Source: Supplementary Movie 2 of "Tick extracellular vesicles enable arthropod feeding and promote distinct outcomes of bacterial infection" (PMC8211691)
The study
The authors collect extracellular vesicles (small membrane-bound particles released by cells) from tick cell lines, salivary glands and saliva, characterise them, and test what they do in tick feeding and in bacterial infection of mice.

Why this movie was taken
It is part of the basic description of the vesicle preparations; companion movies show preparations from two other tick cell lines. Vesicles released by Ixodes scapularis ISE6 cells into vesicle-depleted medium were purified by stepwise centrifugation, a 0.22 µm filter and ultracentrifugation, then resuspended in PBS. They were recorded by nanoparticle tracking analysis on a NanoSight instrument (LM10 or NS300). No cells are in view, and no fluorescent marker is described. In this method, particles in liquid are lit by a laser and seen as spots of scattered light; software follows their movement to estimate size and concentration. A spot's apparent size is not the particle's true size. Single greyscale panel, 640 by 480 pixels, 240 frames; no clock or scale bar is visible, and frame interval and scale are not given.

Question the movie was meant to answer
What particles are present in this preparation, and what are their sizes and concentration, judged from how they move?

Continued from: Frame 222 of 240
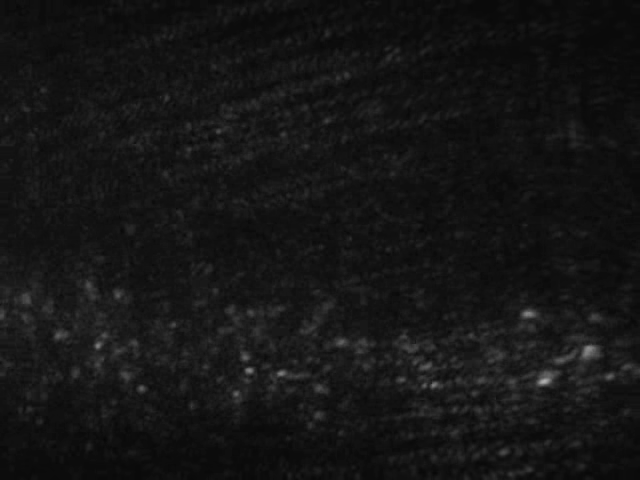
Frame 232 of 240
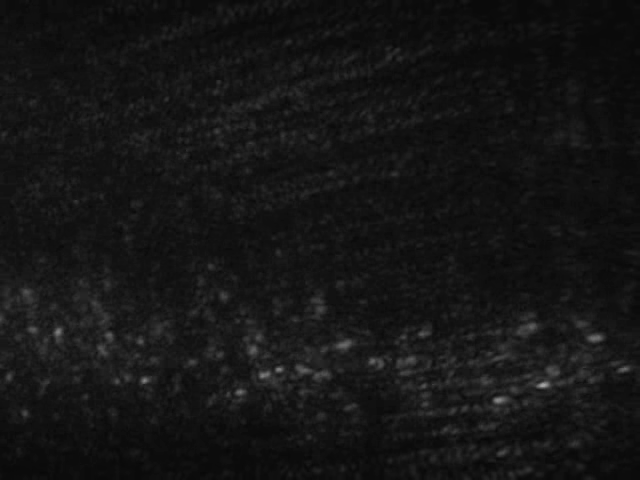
The vesicle-sized particles are still diffusing passively, and several hold their ground while others are lost. Well away from the striations, one isolated particle stays almost in place, while another below it rises slightly and flares, so any shared drift of the PBS is weak.

In the crowd below the band's centre, the sharp particle and its neighbour blur into a brief ring-like cluster, then two close spots appear between their former places. The smaller particle beneath hardly moves. Overlap or changing focus can make such shapes, and identities are lost here, so this shows no aggregation.

Among the striations, the outermost broad spot divides; only its upper part persists as a streak. Two overlapping particles would explain this, though fringes still could. The lower bright spot stays put, and an inner companion returns and flickers. Their spacing is roughly steady for now, but it is more than half as wide again as when the pair was first seen level. They are best read as two slow or fringe-trapped neighbours, not a doublet.

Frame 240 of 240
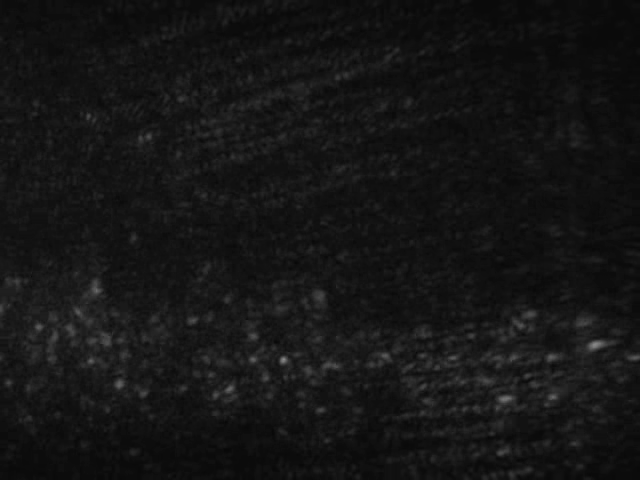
The vesicle-sized particles are still diffusing passively as the recording ends, and the crowd below the band's centre shows how easily neighbours can mimic a pair. Two close spots hold similar spacing and slant for most of the interval. Then the lower one dims and their gap widens by roughly two-fifths. Even before that they lie nearly three spot widths apart, too far for touching vesicles, so they were probably independent throughout. The brighter one rises slightly while the particle beneath creeps sideways, arguing against strong shared drift of the PBS.

Farther along the band, an isolated particle dims and sinks as a neighbour brightens, so tracking could link the two as one long step and underestimate vesicle size. Among the striations, the two well-separated spots fade and return, lie more level and end slightly farther apart, again unlike a doublet. Far above, a faint particle comes into view and lingers.

The movie supports a freely diffusing suspension, but cannot by itself establish vesicle identity, diameter or concentration.

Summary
ISE6 tick cells release membrane-bound vesicles. Once purified into PBS, these have no motor, so water molecules should move them randomly, with smaller vesicles diffusing faster. The movie fits this throughout: traceable particles take short, reversing, mostly unshared steps (frames 1–51), and one far above the bright band wanders sideways, then doubles back (149–163). Across the band, the mean squared displacement of followed spots grows almost in proportion to elapsed time, and shared drift of the PBS is too small to detect, below about 5% of a typical step. Particles brighten, blur and vanish without matching changes in motion, probably as they move in depth through the lit, focused layer; the brightest scatterer at frame 1 soon dims (13). Close approaches recur, but the pairs later separate or lose their identity (66–76, 101–136, 232–240), and resolved spots lie too far apart to be touching vesicles. No fusion or lasting clump is established. Among the striations, most followed spots stay confined, as stray scatter should, but a few bright ones travel and are probably particles (13–33, 123–136, 204–214). The scattering population shows no clear overall change.

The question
The movie answers this only partly. It shows many individually diffusing light scatterers, a few bright and many faint, as expected of a vesicle suspension; frames 13–51 and 149–176 show the independent motion best. It cannot show that they are vesicles, because protein aggregates or lipoproteins could scatter and diffuse similarly. Diameter needs the frame interval, pixel scale, temperature, viscosity and many tracks; concentration needs the observed volume and dilution. None of these is given here, so I give no numbers. In a later study by the same kind of preparation, control ISE6 cells released vesicles mostly up to 300 nm (PMC10854084). Brightness is no substitute for size, since it changes within single tracks (33, 51, 190) and the brighter followed particles are not the slower ones. Overlaps (66, 107–108) and fringes (149, 163) would also disturb counting and linking.

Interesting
Clumps could hide inside single spots. Two touching vesicles would share one blurred spot, so neighbours seen side by side (89, 123, 240) say little about sticking, and the real doublets, if any, look like single particles. Pelleting may clump vesicles in other preparations (PMC6466225). Confidence that clumps are present is low. Cryo-electron microscopy before and after pelleting, or two-colour membrane labelling with co-diffusion tracking, would test this.

A few particles scatter far more than most (1, 190). The preparation could mix small and large vesicles, perhaps of different origin, or contain aggregates. Confidence is low, because focus and lighting explain much of the brightness. Size fractionation, followed by cryo-electron microscopy, marker proteins and detergent sensitivity, could separate these possibilities.

Some scatterers could come from the culture medium. In the later ISE6 study, the medium contained a lipoprotein concentrate and was cleared by ultracentrifugation and filtration before use (PMC10854084). If the same medium was used here, residual lipoproteins could be among the faint spots. Confidence is low. Cell-free medium carried through the same purification, with lipoprotein and vesicle markers, would test it.

